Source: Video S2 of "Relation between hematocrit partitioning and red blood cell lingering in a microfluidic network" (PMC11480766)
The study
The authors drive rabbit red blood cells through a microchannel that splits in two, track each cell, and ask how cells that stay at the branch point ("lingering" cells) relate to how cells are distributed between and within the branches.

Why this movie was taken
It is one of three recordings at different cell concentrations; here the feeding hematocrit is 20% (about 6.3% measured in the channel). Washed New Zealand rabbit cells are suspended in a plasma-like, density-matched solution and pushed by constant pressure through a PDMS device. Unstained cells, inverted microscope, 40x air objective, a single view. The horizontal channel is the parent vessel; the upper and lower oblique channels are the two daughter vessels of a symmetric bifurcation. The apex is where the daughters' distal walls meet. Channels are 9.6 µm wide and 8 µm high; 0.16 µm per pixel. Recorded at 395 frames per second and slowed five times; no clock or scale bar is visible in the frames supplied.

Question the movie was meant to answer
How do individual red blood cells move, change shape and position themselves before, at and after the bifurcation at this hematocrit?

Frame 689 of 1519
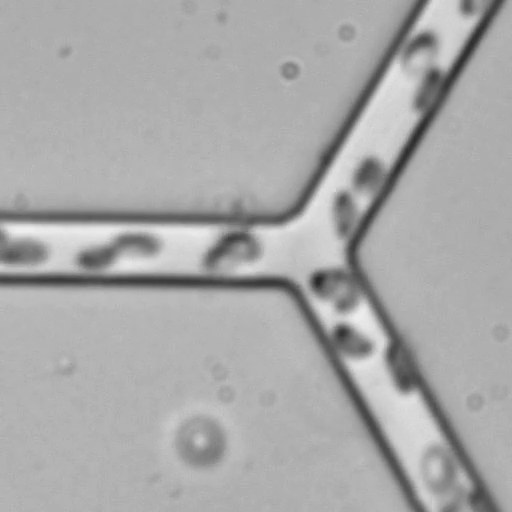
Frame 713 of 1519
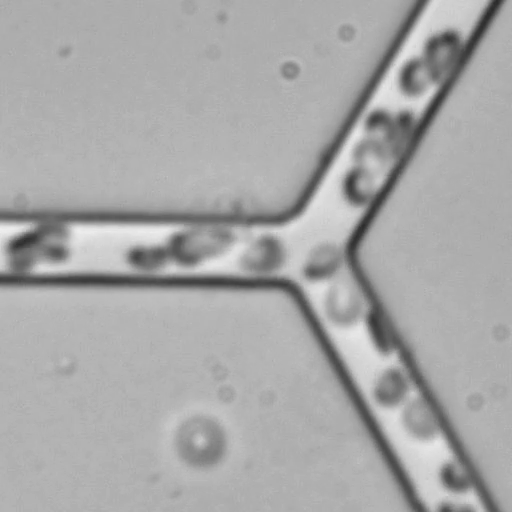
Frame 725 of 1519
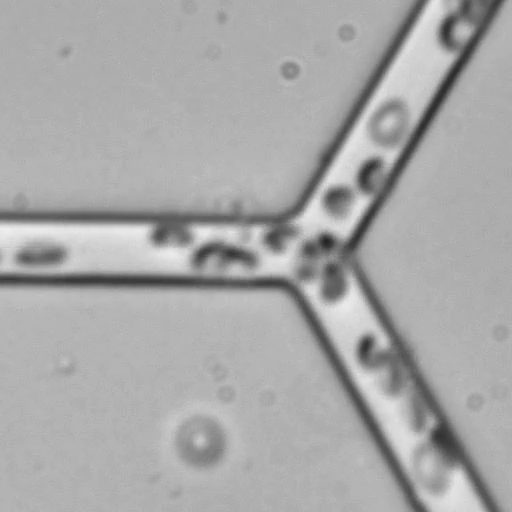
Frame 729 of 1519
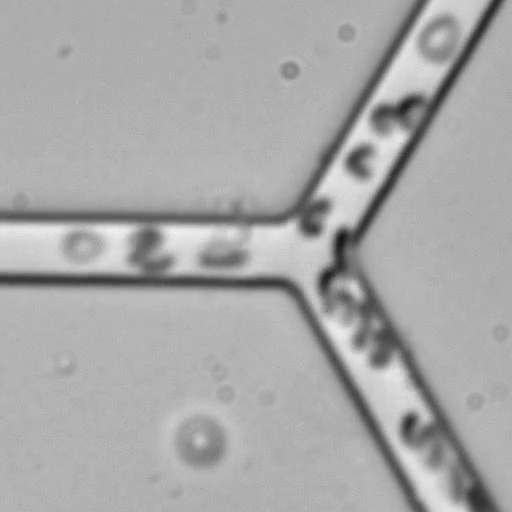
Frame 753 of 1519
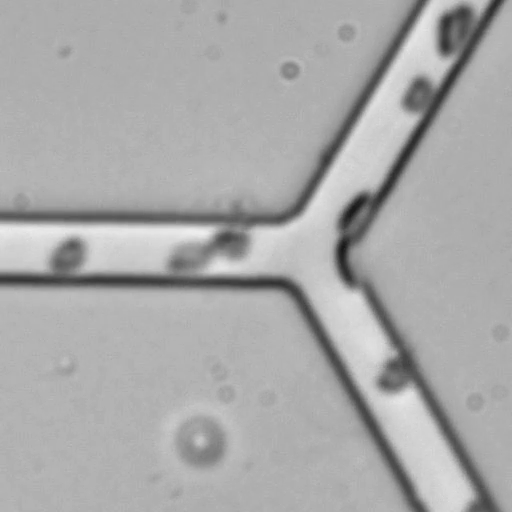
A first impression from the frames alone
A lingering cell catches a follower, making a two-cell chain that drains into opposite branches. Seen: at 737 and 753 one red cell wraps the tip as a thin dark crescent. At 753 a second cell lies end to end with it on the upper distal wall. The notes then have the second cell creeping up the upper wall and the lingerer leaving into the lower daughter. Chains of elongated cells around the apex recur at 304, 910, 1213 and 1343, and a relay keeps the tip occupied at 895-931. Inference: an occupied apex may make the next cell more likely to be slowed, so holds could come in linked series rather than as independent events. Hold time would then depend on crowding as well as on one cell's balance.

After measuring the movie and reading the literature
Cells pile up at a fork without capture
A red cell parked on the tip of a channel fork brushes and briefly slows a following cell, and the two leave by opposite branches, but in three recordings contacts soon after a hold became holds no more often than other contacts (15 of 40 against 54 of 155).

The test that would settle this, hold chance for individually tracked cells matched for arrival position, could not be run: cells move about 100 px between sampled frames and linking failed. What follows rests on one event seen closely and on contact counts.

A red cell driven at the tip of a symmetric fork folds over it, sits, and slips into one branch. The first reader saw one apparently catch a follower and asked whether holds come in linked series.

The event is real. A cell lands at 727-730, is a thin crescent by 733-736 and remains until about 766. At 748 a second cell lies over it, is end to end with it at 754 on the upper wall and is gone at 757, while the resident drains downward. 'Catches' overstates it. The follower's steps fall to about 15-23 px per sampled frame against a usual 40-48 px, for about two sampled frames (by eye). Other cells cross the occupied tip without stopping. The resident was drifting to the lower branch before the contact and continued.

Chains and replacement also appear at 895-934 and in both other movies. Are they linked? Across three movies, contacts starting soon after a hold became holds in 15 of 40 cases, against 54 of 155 later (p=0.85); two other thresholds gave p=0.88 and 0.29. Relays inside unbroken contact escape this count. After central arrivals at an occupied tip, contact was 0.48, 0.52 and 0.62, against 0.44, 0.57 and 0.65 expected if staying and landing are independent. Regression found no positive wall-contact interaction in 15 fits, though the signal saturates.

Some measurements point the other way. Off-wall signal at the highest hematocrit is slightly raised (0.15±0.06), and hold onset there is slightly more frequent soon after a hold (10/65 vs 22/163 bare frames). In Video S1 residents moved toward passing cells (n=19, p=0.003), but not in S2 or S3. Weak coupling is not excluded.

Resident displacement grows with distance from the tip (0.304±0.064 px per px, 64 steps; not significant in S3 alone), as expected for an unstable balance. That each cell's own balance sets its hold is inferred.

The source shows nearly this sequence in Figure 3 and mentions cells lingering on top of others. Its figures for this experiment, S4 and S6, do not split by occupancy. The file also appears re-timed, about 6.7 ms per frame, so durations computed at 395 fps would be wrong (inference). The finding is ordinary and already illustrated in print.

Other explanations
A. An occupied tip makes the next cell more likely to be slowed or held (first reader). For: the one follower at 748-757; weak S3 off-wall and onset terms. Against: 15/40 vs 54/155; no consistent excess over independence. A brief delay is quite possible; a weak effect on holding is not excluded. About 20%.
B. Followers displace the resident and crowding shortens holds. For: replacement in the sequences at 895-934 (S2) and 343-373 (S1); the S1 nudge 2.59±0.68 px per SD, n=19. Against: S2 -0.18±0.56 (n=29), S3 -1.01±2.18 (n=16), pooled p=0.78. About 10%.
C. Cells stick to each other or to the wall. Against: this contact separates within about three sampled frames and cells slide continuously. Below 3%.
D. Overlap in projection without contact: possible at 748 in an 8 µm deep channel; end-to-end geometry at 754 makes real proximity likely. Contact itself is not proven.
E. Splice or drift: excluded for the sampled frames.

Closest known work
Nearest: PMC11480766 (source; opened). Same contact, opposite-branch exit and stacked lingering. Left over: only a null count of holds by recent occupancy.
PMC8917159 (passages opened): simulated cell straddles the apex while others flow around it and later cells' branch choice changes; no chance of being held in the passages read.
PMC4735796 (passages opened): 2D simulation with coaxial cells aggregating at the diverging apex and slowing transit; no hold-by-hold statistics in the passages read.
PMC13351919 (passages opened): in vivo rigid vs healthy cells, residence at forks; no conditioning on occupancy in the passages read.
Barber et al., trade-off interaction (trailing cell takes the opposite branch), known only as cited in the source, not opened.

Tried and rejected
Single-cell linking: failed, about 100 px per sampled frame and wall noise among detections. Arrival mass in a parent window one step long replaced it, so offset matching is only central vs off-centre. Gap CV between holds: biased low by merging, replaced by the count of contacts that became holds. Injected-delay control: too circular to establish power. Resident-nudge effect: 1 of 3 movies only, dropped. Literature searches for lead-trail interaction and for memory at a fork gave nothing closer.

